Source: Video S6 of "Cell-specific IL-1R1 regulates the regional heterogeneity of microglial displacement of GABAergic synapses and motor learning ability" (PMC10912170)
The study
The authors examine how microglia contact neuronal cell bodies and the inhibitory (GABAergic) synapses around them in the cortex of adult mice, and test what IL-1β and its receptor IL-1R1 do in this, and in neuronal activity and motor learning.

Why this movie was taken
It belongs to the in vivo two-photon imaging through a cranial window over the posterior motor cortex of CX3CR1-CreER/+;Ai14 mice. Microglia are red (tamoxifen-induced). Glutamatergic neurons express the calcium indicator GCaMP6s from a CaMKIIα virus (green, brighter when calcium rises). IL-1Ra, which blocks IL-1R1, was given into the lateral ventricle. One panel; printed labels name stages of the recording, from "Base" to "Post". The text does not say what the outlined arrowhead marks in this file. Imaging was at 930 nm, 150–200 µm deep, 1800 frames in 4 min per field; the movie's own timing, the gaps between stages and the scale are not given.

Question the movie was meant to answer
After IL-1Ra, does contact between a microglial cell and a neuronal cell body change over time, and does the neuron's calcium activity change with it?

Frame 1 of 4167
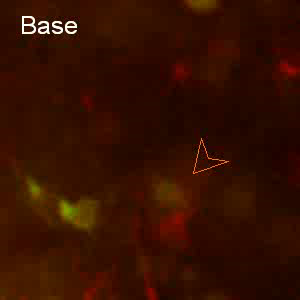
In this patch of upper motor cortex, excitatory pyramidal neurons live among microglia, the resident immune cells. Microglia extend and withdraw fine processes continually, and some settle on neuronal cell bodies, where inhibitory synapses also cluster. In other work, such contacts have been linked to changes in neuronal firing: activated microglia displace inhibitory terminals from cortical somata [PMC4109015], and surveying microglia dampen active neurons through purinergic signalling [PMC8053197]. IL-1β acting through IL-1R1 may help bring microglia to the soma or hold them there; IL-1Ra occupies that receptor without activating it, so the experiment asks whether blocking it alters contact, and whether the neuron's calcium changes too.

At the "Base" stage, a tdTomato-labelled microglial cell, probably its cell body, lies directly against or just below a neuronal soma with a moderate GCaMP6s signal. Without knowing that neuron's resting level, I cannot yet say whether its calcium is raised. The arrowhead points toward this pair, though its meaning is not stated. Thin microglial processes lie nearby, and isolated fragments are probably branches crossing the focal plane. A second neuron-like profile, off to one side, has a brighter, uneven GCaMP6s signal, which could mean higher calcium or simply more indicator. One frame cannot establish firing rate, and at this resolution closeness does not prove membrane contact.

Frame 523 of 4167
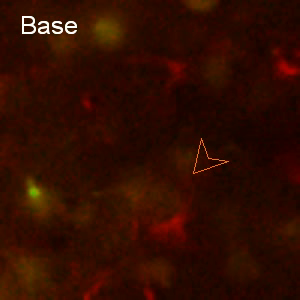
The contacted neuron itself fires early in "Base". GCaMP6s in its soma climbs from the first frames to a clear peak by about frame 25, then sinks to a weak haze by about frame 160, probably as a spike burst ends and pumps clear the calcium. The tdTomato-filled microglial body stays against the soma throughout, so contact and activity already coexist at baseline. The soma then rests, with one small rise near frame 400. A second neuron immediately beside it, about one soma width away on the side farther from the arrowhead, brightens from about frame 380. It sends a thin, probably dendritic, process away from the microglial cell, and its light could be mistaken for the contacted soma's.

Other excitatory neurons fire sparsely and out of step, as expected of upper-layer motor cortex. One beside a microglial process lights up twice with a dim spell between, another rises and declines, and a third flares only briefly. The bright side profile fades quickly and flares again near frame 460, so its signal was mainly high calcium rather than extra indicator.

A thin microglial extension, faintly visible, seems to run along the contacted soma's flank toward the arrowhead. That could be the contact being followed, but no lasting microglial movement is evident.

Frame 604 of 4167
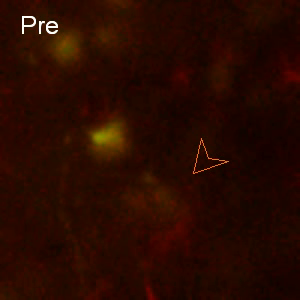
Within the "Base" stage, the neuron at the side completes a calcium transient: its GCaMP6s signal falls steadily while the cell stays in place, as expected when firing slows and pumps clear calcium from the cytoplasm.

The recording then passes to "Pre", whose reference event is not stated. A different neuron is now strongly active, with a second one bright near the top. Different pyramidal cells are therefore active in the two stages, fitting sparse cortical firing, though a small change in depth could also expose different somata. The old scene blends evenly into the new one over about 33 frames, as two separate recordings would under the movie's frame averaging, so the rise at this switch cannot be read as the speed of calcium entry.

The neuron beside the arrowhead remains dim. Its neighbouring microglial cell loses tdTomato brightness, but so do most other microglia as the whole field shifts, which points to a different plane rather than retraction. The thin extension along the soma is no longer resolved, so contact cannot be judged yet.

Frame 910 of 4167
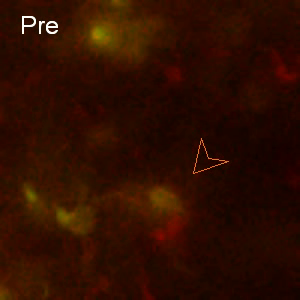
Two adjacent neurons take turns beside the microglial cell. First the neighbour on the far side from the microglial body is active: its GCaMP6s signal rises and falls weakly, with a thin, probably dendritic, process lit on its outer side. Its centre lies about one soma width from the contacted soma, which stays near its resting haze meanwhile. From about frame 885 the contacted neuron brightens sharply, probably as spiking opens voltage-gated calcium channels, and it is still bright at the end of the interval. The whole field shifts slightly at that moment, so a better focal plane may exaggerate the rise.

The microglial cell stays against the contacted soma throughout. Its tdTomato signal partly recovers in the same place, supporting my view that the earlier dimming was not retraction. Close apposition therefore does not keep this neuron silent, though one rise cannot show whether contact alters its firing.

Other neurons take turns: the formerly brightest one decays, with a brief weak rebound, while one upper soma fades as its neighbour brightens and stays bright. Such staggered activity is the comparison needed for judging IL-1Ra.

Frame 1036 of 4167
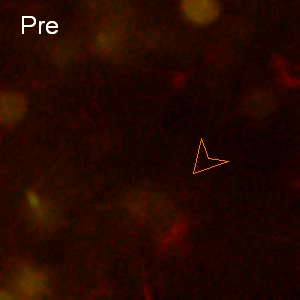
The contacted neuron returns toward low calcium, probably because its spiking stops and pumps clear the ion from the cytoplasm. Its GCaMP6s signal peaks just after the interval begins, then falls steadily while the adjacent microglial tdTomato stays strong, so loss of focus does not easily explain the decline. The microglial cell body remains against the soma as activity falls, having also been there during the rise. In this stage, then, one transient comes and goes without any evident gain or loss of contact.

Later, the neighbour on the side away from the microglial body glows weakly again with its short, probably dendritic, process. Microglia across the field shift together then, so tissue movement or a depth change probably contributes, and the microglial body's narrower outline need not be remodelling.

Other neurons remain out of step: the one with the crescent-shaped signal fades early, a lower neuron rises then declines, and another brightens at the top, though the shift may have helped expose it.

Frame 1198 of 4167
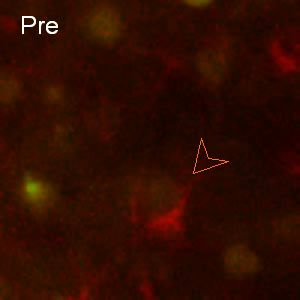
The microglial cell now cradles the neuron. Its body lies against the soma, one tdTomato-filled process follows the flank up to the arrowhead's tip, and a fainter one borders the opposite side. This arrangement appears as the old scene blends evenly into a new one from about frame 1167: microglia across the field brighten and shift together and different neurons come into view. A new recording at a different depth, still within "Pre", is therefore far likelier than rapid process growth. It supports the flank extension I suspected at "Base", and suggests the arrowhead marks this neuron and its contact. The earlier narrow outline was then probably an incomplete optical section of the same cell.

Before this switch, the contacted neuron's GCaMP6s signal stays low; the faint rises and the thin lit process belong to the neighbour on its other side. The contacted soma remains dim once the processes are resolved, so no calcium change can be tied to contact. The side neuron nearly falls silent, then begins brightening before the switch, so part of its strong final signal is probably real activity.

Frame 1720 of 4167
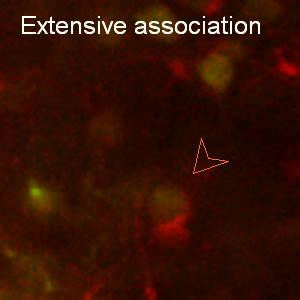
The contacted neuron fires repeatedly while its microglial partner wraps it most clearly. After a small rise near frame 1250, GCaMP6s in the soma reaches two peaks, near 1420 and 1485, each about as strong as its first "Base" transient. It falls back, then peaks again near 1655 and is declining at the end, fitting several bouts of spiking. During the first strong peak a bright spot lights at the soma's apex, probably the base of its apical dendrite. The tdTomato-filled body and the rim along the arrowhead-side flank persist throughout, and the rim is most distinct during the paired peaks. Calcium therefore rises and falls without any gain or loss of body contact.

The stage label becomes "Extensive association" near frame 1670, while the same cells stay in view. The microglial signal around the soma does not grow there; its visible area is slightly smaller than in late "Pre", so greater wrapping is not demonstrated. The new label suggests "Pre" means before this association rather than before IL-1Ra, but neither is stated.

Nearby neurons remain out of step: two in the upper part of the tissue alternate in brightness before one stays active, while another flares as a ring, probably cytoplasmic GCaMP6s around its nucleus, then vanishes.

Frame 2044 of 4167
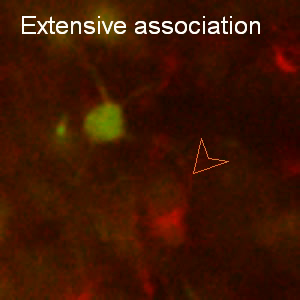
The contacted neuron drifts into a quiet spell while its contact lasts. Its GCaMP6s signal fades early in the interval and stays near background, although the tdTomato-filled body remains against the soma. A second process along the opposite side becomes strikingly clear from about frame 1790, stays bright for more than 100 frames, then weakens. The arrowhead-side rim is thinner by the end, when a faint strand again reaches toward the arrowhead. Low calcium thus coincides with contact on at least two sides. Similar quiet spells occurred in "Pre", so suppression by the microglial cell remains a guess.

A separate microglial fragment also appears above the soma near frame 1790. Both structures arise as one scene blends into another, so a new recording plane explains their appearance better than growth. The fragment then shifts gradually toward the soma while dimming, as other microglia barely move; it could be a motile process tip, or an oblique branch drifting through focus.

The quiet is not shared: a ring-shaped neuron flares near 1835, the side neuron fades, recovers and fades again, and a previously faint upper neuron then flares along with its dendrites, fitting a strong spike burst that raises calcium in soma and processes.

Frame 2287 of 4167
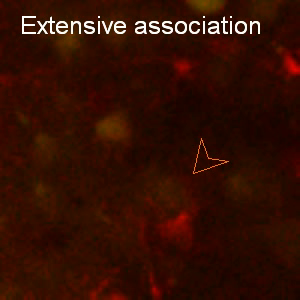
The contacted neuron stays quiet while its microglial partner holds on. Its soma remains a weak GCaMP6s haze against the tdTomato-filled microglial body, apart from a short streak that lights across its apex and soon fades. It lies where a spot lit during the strong bout in "Pre", so it is probably the soma's own apical dendrite or one crossing it. With the soma so dim, it is weak evidence for somatic spiking. Contact neither visibly grows nor breaks as calcium stays low, and the process on the opposite flank remains visible. While the whole field is displaced midway, GCaMP6s haze appears within the lower half of the microglial body's outline, so another neuron probably lies directly below or behind it. The fragment above the soma fades without forming a clear contact, favouring a branch passing through focus over an advancing tip.

The upper neuron, with no resolved microglial body against it, dims, flares again with its dendrite, then decays steadily, as if a renewed burst had ended. Somata beside the arrowhead and along the side light later and fade, though drift may have helped expose them.

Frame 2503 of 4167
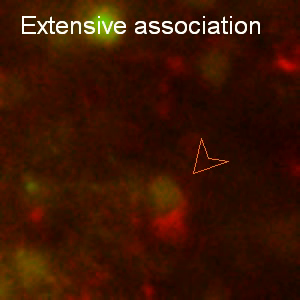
The contacted neuron comes out of its quiet spell without losing its microglial partner. GCaMP6s in the soma starts to rise near frame 2395, climbs to a peak near 2437 with a faint, probably dendritic, line lit beside it, then declines slowly, as expected when a spike burst loads calcium faster than the cell clears it. The first part of the rise coincides with one recording blending into the next, but the signal doubles after the blend is complete, so the burst is probably real. The tdTomato-filled body stays pressed against the soma like a cap, with a short rim up the arrowhead-side flank. "Extensive association" therefore still permits activity, which weakens the idea that contact alone holds this neuron silent.

The process on the opposite flank is hard to resolve and lower microglial branches change with the new plane, so withdrawal is not shown. The fragment above the soma returns at the same switch and ends as part of a faint strand toward another microglial profile, supporting a branch in shifting focus.

Meanwhile, the upper neuron falls silent, while one at the top flares strongly.

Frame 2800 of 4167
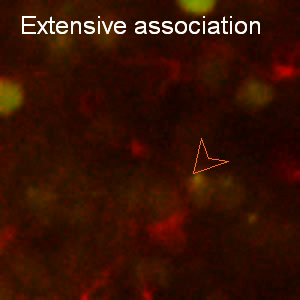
The contacted neuron fires a second probable burst before falling quiet, while its microglial partner stays beside it. After the earlier decline, GCaMP6s in the soma rises quickly to a brighter peak, then drops toward background over the second half of the interval, as expected when spiking stops and calcium is cleared. At the peak, the tdTomato-filled body still caps the soma and its rim follows the arrowhead-side flank, so "Extensive association" accommodates repeated activity.

As calcium falls, the microglial body dims and becomes angular, and the rim fades. Partial loosening is possible, but a lower branch becomes clearer and new neuronal profiles appear near the arrowhead, so drift in depth is likelier and may exaggerate the calcium decline. A separate microglial fragment at the side lengthens and moves away from the neuron, either a motile process or an oblique branch crossing focus.

Nearby somata remain out of step: one side neuron peaks with the contacted cell, while its neighbour flares briefly afterwards.

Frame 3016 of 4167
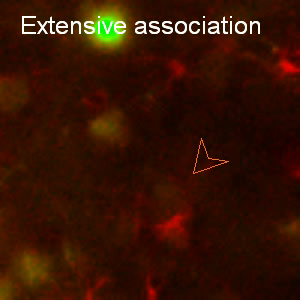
The contacted neuron has entered another quiet spell, and its microglial partner stays. GCaMP6s in the soma remains a weak haze with only slight fluctuations, so no clear spike burst follows the last one. The tdTomato-filled body keeps its place beneath the soma, regaining a fuller outline before narrowing again as the view changes near frame 2975, which weakens the partial loosening I considered earlier. The flank rim is faint at best, so the extent of wrapping cannot be judged. "Extensive association" has now spanned quiet, two bursts and quiet again without a visible break in body contact.

Neighbours keep taking turns. The side neuron opposite the arrowhead holds high calcium, then decays, while another peaks early and fades. A top neuron then becomes the brightest of the interval, but its whole climb coincides with one scene blending evenly into another. It was therefore probably already strongly active when the new recording began, and its speed of calcium entry cannot be read. A soma appears beside a looped microglial process at the same switch, as other microglia sharpen, so a new plane may have exposed both.

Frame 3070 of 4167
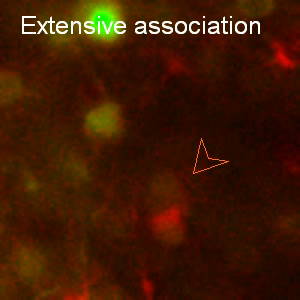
The contacted neuron stays quiet and its microglial partner stays against it, so their pairing persists while the imaged plane shifts. About midway, neurons and microglia move together and fine microglial branches blur; the tdTomato-filled body then changes from an angular, branched outline to a compact, rounder one. A real microglial rounding would not displace its neighbours, so this is probably a different optical section through the same cell. The neuronal soma above it becomes slightly easier to see as a weak GCaMP6s haze, but shows no clear calcium transient. The flank rim remains unresolved, so wrapping still cannot be judged.

The soma beside the looped microglial process gains a fuller outline, then brightens with a thin, probably dendritic, process rising from it. This supports focal exposure for its appearance, although some of the later brightening may be calcium entry. The top neuron keeps its calcium high, while the lower side neuron fades and becomes blurred.

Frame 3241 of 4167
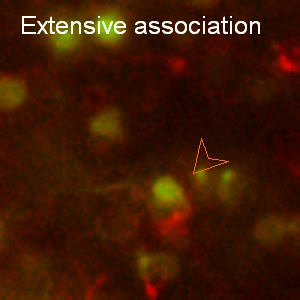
The contacted neuron breaks its quiet spell with another probable spike burst, the strongest so far, while its microglial partner still touches it. GCaMP6s in the soma stays hazy for most of the interval, strengthens slightly, then jumps to a clear peak at the end as a thin, probably dendritic, line lights on the far side. The tdTomato-filled body is angular again beneath the soma, and its rim up the arrowhead-side flank returns just before the peak. Neuronal profiles near the arrowhead and a ring-like soma below also emerge, so a small change in depth may exaggerate the rise and explains the rim better than fresh wrapping.

A neuronal haze brightens within the lower half of the microglial body's outline early on and then fades, so the rounder outline I described earlier probably included another, overlapping soma.

The soma beside the looped process and one at the side brighten, dim and brighten roughly together. Their shared dip comes while the whole field is displaced, so tissue movement explains it at least as well as shared input. The top neuron decays as its neighbour rises.

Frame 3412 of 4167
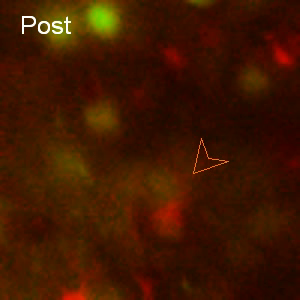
The contacted neuron moves down from its burst while its microglial partner stays beneath it. GCaMP6s in the soma halves by about frame 3300 while the tdTomato-filled body is still clearly resolved, so calcium clearance probably leads. The fall then pauses near 3325, as the adjacent neuron on the far side brightens with its own outward dendrite and the contacted soma's apical process lights. The two cells may be briefly active together, though overlapping light could contribute. Both then fade, but the contacted soma has not quite reached its usual resting haze by the end. The ring-like soma and branches below fade too, so drift adds to the decline.

The stage label then becomes "Post", which fits "Pre" and "Post" flanking the association rather than the drug, though this is unstated. Cells jump together at about the same time, so the body's rounder outline and missing flank rim cannot be read as unwrapping. The body still abuts the soma.

Neighbours remain independent: the soma beside the looped process dims and then recovers, another on the arrowhead's side gradually brightens, and both weaken at the switch.

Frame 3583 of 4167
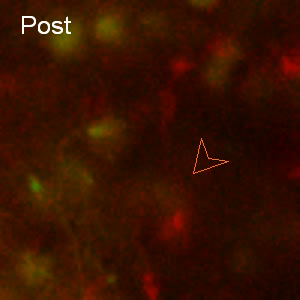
The contacted neuron settles back to low calcium in "Post", finishing the decline from its last burst, while its microglial partner stays beside it. GCaMP6s in the soma falls to a weak haze. Midway, a spot lights in the adjacent neuron on the side away from the microglial body and soon fades, so it is not evidence for spiking in the contacted cell.

The visible tdTomato signal around the soma shrinks by roughly a third between about frames 3440 and 3530, although a microglial cell elsewhere in the field stays bright. Simple loss of focus across the whole field therefore does not fully explain it. A slight withdrawal or thinning of coverage is possible, but the tissue is still resettling after its jump, and cells at different depths need not dim together. The flank rim stays unresolved. At the very end, a neuronal profile with overlying microglial signal emerges as another recording begins to blend in.

The strongly active top neuron holds high calcium, then declines steeply well before that blend while its immediate neighbour keeps its signal, which fits the end of a spike burst better than defocus.

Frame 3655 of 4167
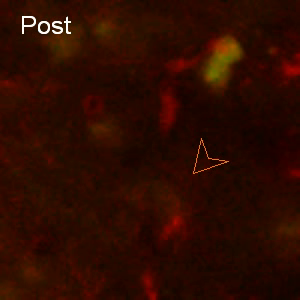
A different neuron, one with its own microglial partner, has high calcium as a new recording plane replaces the old one, while the contacted neuron stays quiet. The elongated profile with overlying tdTomato signal brightens mostly during an even blend of two scenes that ends near frame 3605, so that climb cannot be read as calcium entry. Its signal is still slightly higher by about 3630, then dips. The dip comes after the blend, while the looped and nearby microglial profiles stay clear, which better fits real calcium clearance after spiking. A microglial process is now visible reaching this neuron, more likely exposed by the new plane than newly grown. Microglial apposition and high calcium thus coincide here too.

The contacted neuron remains a weak haze above its microglial partner, whose body turns narrower and angular again without leaving its place. The change of plane prevents me from reading this as further loss of contact, and the flank rim is still unresolved.

The fading of top and side neurons also belongs to the blend, but the soma by the looped process dims after it while that process stays sharp, suggesting some real calcium decline.

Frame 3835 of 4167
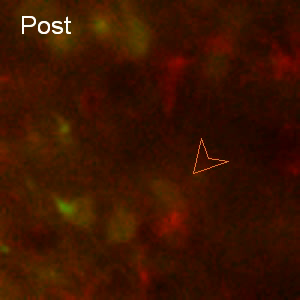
The neuron with its own microglial partner ends its burst and returns toward low calcium. GCaMP6s in the soma falls quickly at first, then more slowly, while the overlying microglial signal and nearby processes remain visible. This supports real clearance after spiking, and only the final fading, when microglia blur together, probably owes much to depth. Calcium here also falls without an obvious loss of apposition.

Beside the arrowhead, the adjacent neuron on the far side of the contacted soma lights briefly with its outward, probably dendritic, process, then fades. The contacted soma shows only a slight rise later, near frame 3780, so it stays largely quiet while its immediate neighbour, farther from the microglial body, is active. The tdTomato-filled body stays against the dim soma; its rounder late outline coincides with the blur, so neither rounding nor unwrapping is shown.

Several somata emerge late on the side opposite the arrowhead, one of them bright, probably combining focal exposure with activity. Two top neurons peak one after the other, still out of step.

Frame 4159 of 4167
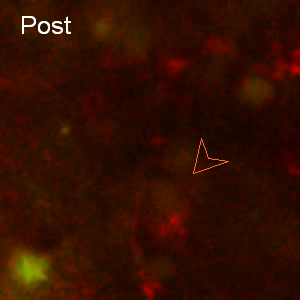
The contacted neuron fires once more in "Post", then ends the movie at low calcium with its microglial partner still against it. GCaMP6s in its soma rises from about frame 3990 to a clear peak near 4020, about as strong as its "Base" and first "Pre" transients, then fades over roughly 100 frames. The tdTomato-filled body stays in place with little change in brightness. The adjacent neuron on the far side and another beside the microglial body brighten at about the same time, so these close neighbours may share a brief bout of activity, or a small shift in focus may favour all three. A faint rim sharpens with the peak, but reduced or renewed wrapping is not shown.

The neuron beside the microglial body dims, flares with a thin process, and declines. The lowest side neuron brightens, dips, then rises again as other neurons fade, which supports real calcium entry there.

Across the movie, body contact spans both quiet spells and bursts, and every labelled stage contains at least one clear transient in the contacted neuron. Its largest burst came late in "Extensive association", but shifting depth and one cell cannot separate an effect of contact from sparse firing. With the timing of IL-1Ra unstated, no drug effect can be assigned either.

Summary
In this cortex, pyramidal neurons fire sparsely, raising calcium during probable spike bursts and then clearing it, while microglia stay close to some of their somata. From "Base" to "Post" (frames 1–4159), one tdTomato-labelled microglial cell body remains beside the neuron near the arrowhead.

That neuron's clear GCaMP6s transients fall in every stage: near frame 25 in "Base"; near 918, 1420, 1485 and 1655 in "Pre"; near 2437, 2612 and 3249 in "Extensive association"; and near 4020 in "Post". Most are of similar strength; only 3249 is about twice the others. Long quiet spells separate them, including about 1800–2390, well within "Extensive association". A second neuron one soma width away has its own transients and dendrite, and accounts for the rises seen between 604 and 880. Neighbouring neurons mostly take turns, so the field shows no general silence or shared activation.

The movie appears to join seven recordings of about 600 frames, blending near 585, 1185, 1785, 2385, 2985 and 3585. Changes at those moments are changes of view, not events in the tissue.

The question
Partly. The visible microglial signal around the soma does vary. It is moderate in "Base", smaller in early "Pre", about three times larger from frame 1200, and similar through "Extensive association". In "Post" it falls to about half that level. However, the increase comes at a recording join, well before the label changes, and a microglial cell elsewhere brightens and dims with it, so most of the change is probably depth. The shrinkage at 3440–3530 is the best candidate for a real loss of coverage, because that other cell stays bright, but the tissue was still resettling.

Calcium varies too, but not in step. Its average is higher in late "Pre" and "Extensive association" than in "Base" or "Post", yet the section with the largest microglial coverage (1805–2365) is among the quietest. Calcium follows the distant microglial cell's brightness as well as it follows the contacting one (correlation about 0.3 for each), so focal plane alone could produce that link. Contact therefore does not abolish activity here. In another movie of this study, a neuron labelled "Association" also fires repeatedly with a microglial body against it. One neuron, unstated IL-1Ra timing and no vehicle comparison mean the movie cannot assign any change to IL-1R1 blockade.

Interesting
The microglial cell body, rather than only a process, keeps its place beside one soma (frames 1–4159). It could be a satellite microglial cell in a lasting partnership. I am fairly sure of proximity, but not of membrane contact. Dense z-stacks with a structural neuronal label, then electron microscopy of the same pair, would test this.

One microglial cell may serve several neurons: GCaMP6s haze lies within the lower half of its outline near 2150 and 3116, and a separate neuron beside it flares near 4010, together with the contacted soma. It might sense or influence them all. I am moderately unsure, because the profiles may lie at different depths. Volumetric calcium imaging, followed by ablation of that microglial cell, would test it.

Signals on the soma's far side have two sources. One is the adjacent neuron with its outward dendrite (604–880, 3326, 3697), active at times when the contacted cell is quiet. The other is a spot or streak at the contacted soma's apex (1420, 2250, 3325), probably its apical dendrite. The streak near 2250, lit above a dim soma, could be local dendritic calcium, but a crossing dendrite is as likely. Sparse or soma-targeted GCaMP with fast volumetric imaging would separate them.

